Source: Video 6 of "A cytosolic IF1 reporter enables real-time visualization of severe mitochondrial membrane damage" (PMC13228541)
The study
The authors wound the epidermis of living, immobilised adult C. elegans with a UV laser and study how mitochondria respond. They follow MAI-1, a worm homolog of the ATP synthase inhibitor IF1 that lacks a mitochondrial targeting sequence.

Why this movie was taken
To follow MAI-1 and mitochondrial membrane potential together after a large laser wound. Green is MAI-1::GFP, expressed in the epidermis (col-19 promoter); magenta is TMRE, a dye that reports mitochondrial membrane potential. Two enlarged regions are side by side: a1 (left) at the wound site, a2 (right) near it. The yellow (a1) and white (a2) arrowheads mark mitochondria the authors follow. Spinning-disk confocal, single plane. The printed clock, read as min:s, runs from -00:05 (before wounding) to 05:00; 62 frames, so about 5 s apart (the caption says 5 frames per second, which does not fit the clock). Scale bar 10 µm by the caption; the related figure's zooms use 5 µm, so this is unsure.

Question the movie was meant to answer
How do the TMRE and MAI-1 signals change over time after wounding in each region, and how do they relate to each other?

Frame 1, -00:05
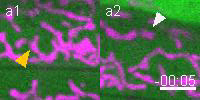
The adult epidermis, mostly a large syncytium under the cuticle, is intact here, and its mitochondria are energised. Respiration pumps protons out of the matrix, and the resulting potential across the inner membrane drives ATP synthase and draws in the cationic dye TMRE. TMRE fills long, branched tubules in both regions, with a dense cluster in a1, so these mitochondria are polarised and mostly not fragmented before the wound.

MAI-1::GFP is spread diffusely between the tubules and shows no clear enrichment along them, as expected for a protein without a mitochondrial targeting sequence. Its much brighter patch at the edge of a2 has a sharp border and is probably thicker cytoplasm or a different epidermal compartment, rather than a wound response.

In other systems, IF1 sits in the matrix and blocks ATP synthase from running backwards and consuming ATP when the potential collapses. MAI-1 resembles IF1 but appears to be outside, so reaching the enzyme would require the mitochondrial membranes to be breached or crossed some other way. The laser will damage the plasma membrane, which in this tissue is known to let in calcium. Comparing a1 with a2 tests whether potential loss and any MAI-1 recruitment coincide, and whether both depend on distance from the wound.

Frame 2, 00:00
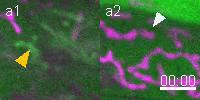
The laser has collapsed the membrane potential at the wound within one roughly 5 s interval. Nearly all the tubules and the dense cluster in a1 lose TMRE, leaving one bright and one dim short mitochondrion. A TMRE haze fills cytoplasm that had none, so the dye is probably escaping from the mitochondria, and bleaching alone cannot explain the loss. Such speed suggests that the inner membrane was breached or its permeability pores opened, through direct laser damage, calcium overload or both.

MAI-1 already forms faint strands and a curved segment near the arrowhead. It was weaker over the mitochondria before the wound and is now stronger along their former courses, so it is probably gathering on or in depolarised mitochondria that are still there. The cytosolic MAI-1 around them is dimmer, with a dark patch at the centre that probably marks destroyed or leaking cytoplasm.

In a2, most tubules remain polarised without MAI-1 enrichment. A cluster at the edge blurs into haze beside a tubule that stays sharp, either through sudden TMRE loss or because the tissue has shifted out of the focal plane.

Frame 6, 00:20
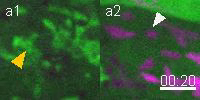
Mitochondria near the wound are now losing potential over seconds rather than all at once. In a2, TMRE falls fastest in the branched tubule at one edge, mostly gone by 00:20, while those on the opposite side stay bright; such uneven loss is hard to blame on bleaching alone. In this epidermis, large laser wounds send waves of mitochondrial calcium uptake outward within seconds (PMC13655164), so calcium is a plausible cause.

The long tubules also break into short, thicker pieces by about 00:15, suggesting fragmentation and swelling, although unlabelled bridges could span the gaps. Pieces of one continuous tubule then diverge: the middle piece has lost about half its TMRE by 00:20 while the far piece keeps nearly all, as if the break had isolated them electrically.

At the wound, the last polarised mitochondria lose TMRE by 00:05, and MAI-1 builds up on rods, round bodies and clumps. Cytosolic MAI-1 dims by about 40% there and 20% in a2, consistent with a draw on the shared cytosolic pool, though leakage or quenching of GFP could add to it.

In a2, the arrowed mitochondrion dims without gaining MAI-1, so partial depolarisation appears insufficient or recruitment lags. One MAI-1 spot does appear at the fading edge by about 00:15.

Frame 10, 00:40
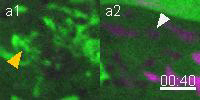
Depolarisation is advancing through much of a2 in parallel, with each mitochondrion fading at its own rate. The branched edge tubule lost half its TMRE within about 10 s; the arrowed mitochondrion and two in the middle took 15-25 s, and the elongated one farthest from the edge needs about 45 s. By 00:40 the arrowed mitochondrion keeps about a quarter of its TMRE and the middle pair are faint, rounder remnants, while their neighbours at the far edge stay bright. Gradual fading suggests progressive proton leak or failing respiration, though TMRE also needs time to leave the matrix.

The depolarised a2 mitochondria show as dark gaps in the cytosolic MAI-1, so their membranes probably still exclude the protein. This strengthens the idea that losing potential is not immediately sufficient for recruitment: either MAI-1 lags, or it needs a further step, such as membrane permeabilisation. The exception is the MAI-1 spot at the edge nearest the early losses, which grows severalfold over this interval.

At the wound, where potential collapsed first, MAI-1 keeps accumulating on the same structures. The clump by the arrowhead and the nearby rods brighten and sharpen with no return of TMRE, suggesting continued binding or entry from the cytosol.

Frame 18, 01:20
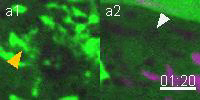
Loss of potential and MAI-1 recruitment are now clearly separated in a2. The two elongated mitochondria on either side of the arrowed one fall to near background by about 01:10-01:20. The group at the far edge stays polarised, although measured members have lost about a quarter to 40% of their TMRE since wounding, so they too are partly depolarised or bleached. The arrowed mitochondrion has also reached background, yet MAI-1 still does not mark it, and several depolarised neighbours remain dark gaps in the cytosolic signal.

At the wound MAI-1 appeared within about 5 s of collapse, so a short fixed lag cannot explain the difference. A longer, variable lag still could: in a companion movie from the same study, one mitochondrion brightened above the cytosol with MAI-1 only about 50 s after losing TMRE. More severe damage, such as ruptured membranes, probably opens MAI-1's binding sites sooner at the wound.

There, MAI-1 keeps accumulating on the same rods, clumps and large cluster, with the strongly marked area roughly doubling since 00:40 and no return of TMRE. The MAI-1 spot at a2's edge also brightens and enlarges, so recruitment is not confined to a1 but remains local.

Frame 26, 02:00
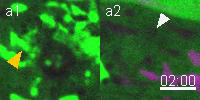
Depolarisation in a2 has stopped spreading, while MAI-1 recruitment at the wound continues. The mitochondria at a2's far edge hold a steady TMRE signal from 01:20 through 02:00, so they can still keep a proton gradient. Their persistence under the same imaging argues against general bleaching as the main cause of the earlier losses. The depolarising signal has probably weakened with distance or time, or these mitochondria can buffer it.

The arrowed mitochondrion has now been near background for roughly 45 s without visible MAI-1 enrichment, and depolarised neighbours still exclude MAI-1 as dark gaps. This strengthens the case that recruitment needs more than lost potential, at least over this time.

At the wound, the area strongly marked by MAI-1 grows by nearly half, almost as fast as before: a thin strand, rods and several small round bodies brighten and sharpen, and the large cluster fills in. The brightest structures are near display saturation, so further gain there could be hidden. Cytosolic MAI-1 begins to recover in parts of both regions, so the local pool is not simply being exhausted. TMRE does not return at the wound, suggesting lasting damage to these mitochondria.

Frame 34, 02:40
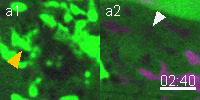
The first mitochondria in a2 appear to be starting to rebuild their membrane potential. Of the two elongated ones flanking the arrowed mitochondrion, both recently near background, the one farther from the polarised group regains a faint but rising TMRE signal from about 02:25 to 02:40. Its partner is barely above background so far. Resumed proton pumping, perhaps as calcium falls or a leak closes, would draw the dye back in. The polarised far-edge mitochondria show no consistent gain, so a small focus change cannot easily account for it.

If the recovery is real, the inner membrane of this mitochondrion is probably sealed. That fits its continued exclusion of MAI-1 and suggests its depolarisation was reversible. The arrowed mitochondrion itself shows no clear TMRE recovery or MAI-1 enrichment.

At the wound, MAI-1 recruitment is slowing: the strongly marked area grows by only about an eighth, with filling in where one clump meets the large cluster, although display saturation hides some gain. TMRE remains absent from these structures, so MAI-1 still marks mitochondria that are not recovering.

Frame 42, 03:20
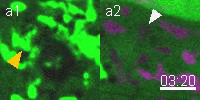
Repolarisation in a2 is now convincing and spreading to more mitochondria. The two elongated ones flanking the arrowed mitochondrion take up TMRE steadily through the interval. By 03:15-03:20, smaller bodies that had been dark gaps in the middle of a2 also gain a faint signal, and the arrowed mitochondrion shows at most a trace. The far-edge mitochondria, polarised throughout, hardly brighten, so a focus change alone is now a weaker explanation. Proton pumping is probably outpacing the leak again, perhaps as calcium is cleared.

Recovery is staggered: the elongated pair, among the last to depolarise, refill first, while most that had collapsed by about 00:40 lag. Probably the harder-hit mitochondria need longer to restore their gradient. One small mitochondrion near the bright compartment breaks the pattern, having faded early yet begun refilling by about 03:00, so the order of loss does not fully set the order of recovery. All refill without having visibly gained MAI-1, so their depolarisation was reversible and did not by itself recruit it.

At the wound, MAI-1 stays on the same rods and clumps with little further gain and no TMRE return, consistent with lasting damage there.

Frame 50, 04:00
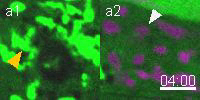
The arrowed mitochondrion is now repolarising after about two minutes with TMRE at background, so even a long collapse here was reversible. Its signal becomes distinct by about 03:30 and strengthens through 04:00. The smaller bodies in the middle of a2, and those toward the edge where potential was lost early, refill over the same period, while the polarised far-edge group changes little. TMRE fills the places that had been dark gaps in cytosolic MAI-1, confirming that at least these gaps were intact mitochondria excluding the protein.

These mitochondria can again hold a proton gradient, so their inner membranes are probably sealed and their respiratory chains working. They remain short, separate ovals and rods, so potential returns before any visible rebuilding of the tubules.

MAI-1 never visibly marked the arrowed mitochondrion during its collapse or recovery. At the wound, the MAI-1-laden rods and clumps barely change beyond slight drift and regain no TMRE. The MAI-1 spot at a2's edge looks smaller only as the tissue drifts out of the panel, which is not evidence that MAI-1 is leaving. MAI-1 therefore tracks lasting damage better than loss of potential alone.

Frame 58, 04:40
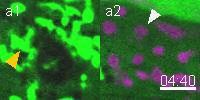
Recovery in a2 continues, fastest in the mitochondria that started late. By 04:40 the arrowed mitochondrion has gained about a quarter more TMRE, and those in the middle and toward the early-collapsing edge over a third more, whereas the elongated pair that recovered first is levelling off. Proton pumping therefore still appears to exceed the leak in the late starters. The arrowed one stands at about two thirds of its pre-wound signal and remains dimmer than the brightest polarised mitochondria, which suggests its potential is only partly restored, although dye re-entry and differences in focus also affect brightness. None of these refilling mitochondria gains visible MAI-1.

Potential is still returning ahead of shape. The mitochondria stay separate, and two near the early-collapsing edge look rounder than at 04:00, with no sign of tubules rejoining. The rounding could reflect continued remodelling or a slight focus shift.

At the wound, the MAI-1-marked rods and clumps only drift slightly, with no clear new recruitment and no TMRE return. MAI-1 is therefore stably retained there, probably bound to or trapped in mitochondria too damaged to repolarise within these minutes.

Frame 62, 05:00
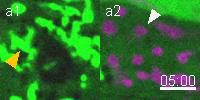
Both regions have nearly reached a steady state, with little change in TMRE or MAI-1 beyond slight drift and frame-to-frame flicker. In a2, the arrowed mitochondrion and its neighbours hold their regained TMRE, mostly two thirds to four fifths of the pre-wound signal, as separate ovals and short rods. Proton pumping therefore now roughly balances leak, though any further slow recovery would be hard to see over 20 s. No tubules visibly rejoin, and none of these mitochondria gains MAI-1.

One small body beside the MAI-1 spot at a2's edge behaves differently: it held TMRE just after wounding, yet is still dark at 05:00 in both TMRE and MAI-1. Lasting loss of potential is thus not always followed by recruitment within five minutes.

At the wound, the MAI-1-marked rods and clumps stay bright and without TMRE, and the central dark zone does not visibly refill. MAI-1 there is probably held by stable binding or trapping, although display saturation could hide small changes.

Over five minutes, loss of potential was common to both regions, and MAI-1 accumulated only where it did not return. MAI-1 probably gains access through ruptured or permeabilised membranes; the movie cannot show whether it binds ATP synthase or affects recovery.

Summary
Epidermal mitochondria pump protons to maintain the membrane potential that retains TMRE, while MAI-1 sits in the cytosol around them. At -00:05 both regions contained polarised, mostly tubular mitochondria without MAI-1 enrichment.

By 00:00 the wound had collapsed nearly all potential in a1, releasing a brief TMRE haze, and MAI-1 already faintly marked structures along former tubules. Cytosolic MAI-1 dimmed by about 40% in a1 and 20% in a2 within 20 s. MAI-1 accumulated strongly at the wound until about 02:00, more slowly to about 03:00, then stayed on rods and clumps around a dark centre, with no TMRE return through 05:00.

In a2, the tubules broke into short pieces by about 00:15 and lost potential in parallel but at different rates. The arrowed mitochondrion kept about a quarter of its TMRE at 00:40 and reached background by about 01:20. A group at the far edge dimmed by a quarter to 40% but stayed polarised. From about 02:25 most of the depolarised mitochondria regained TMRE in turn, the arrowed one distinctly by 03:30, and they neared a plateau by 05:00 as separate ovals and rods, mostly at two thirds to four fifths of their pre-wound signal. Calcium entry is a likely cause of this reversible collapse, since large wounds here drive waves of mitochondrial calcium uptake (PMC13655164), whereas ruptured or permeabilised membranes probably admitted MAI-1 at the wound.

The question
The movie answers the time courses clearly and the relationship partly. In a1, TMRE vanishes between -00:05 and 00:05, mostly by 00:00, while MAI-1 appears, grows (00:40, 02:00) and persists (04:00, 05:00). In a2, TMRE fades through 01:20, stays low at 02:00 and returns by 04:00, while the arrowed mitochondrion never visibly gains MAI-1.

No resolved mitochondrion carries both signals after wounding, but loss of potential alone does not recruit MAI-1. MAI-1 accumulates only where TMRE fails to return, yet one small body at a2's edge stays without either to 05:00, so lasting loss does not always bring recruitment within five minutes. Collapse and first recruitment at the wound share one 5 s interval, so their order is unresolved there; in a companion movie, MAI-1 rises above the cytosol only about 50 s after one mitochondrion depolarises. Binding to ATP synthase, and whether MAI-1 prevents recovery or merely marks damage, cannot be judged.

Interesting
1. MAI-1-marked structures at the wound remain rods and branched clumps, while many recovering mitochondria in a2 become ovals; a companion movie with an outer-membrane marker shows the same contrast. Rounding may need intact membranes and a calcium response, with severe damage freezing shape. Wound-induced fragmentation is known to need MIRO-1 and cytosolic calcium but not DRP-1 (PMC7044169). Fairly sure of the contrast, unsure of the cause. Test: add a potential-independent outer-membrane marker and compare MIRO-1 and GTL-2 mutants.

2. One continuous a2 tubule breaks by about 00:15, after which its middle piece depolarises and later recovers while its far piece stays polarised. Fragmentation may protect distant mitochondria by isolating them electrically. Fairly sure of the sequence, though thin bridges could be missed; the benefit is a guess. Potential also returns before tubules rejoin, which fits earlier work in which fragments persisted for hours (PMC7044169). Test: photoactivate matrix GFP to check continuity while following TMRE, and ask whether depolarisation spreads farther in MIRO-1 mutants.

3. Neighbours reach different ends: still polarised, recovered, lastingly dark without MAI-1, or marked by MAI-1. Each mitochondrion may have its own damage threshold, set by calcium load or membrane rupture. Fairly sure of the pattern; the mechanism is a guess. Test: image matrix calcium with TMRE and MAI-1, vary laser dose, and remove both MCU-1 and ATAD-3, because uptake continues after a delay without MCU-1 alone (PMC13655164).

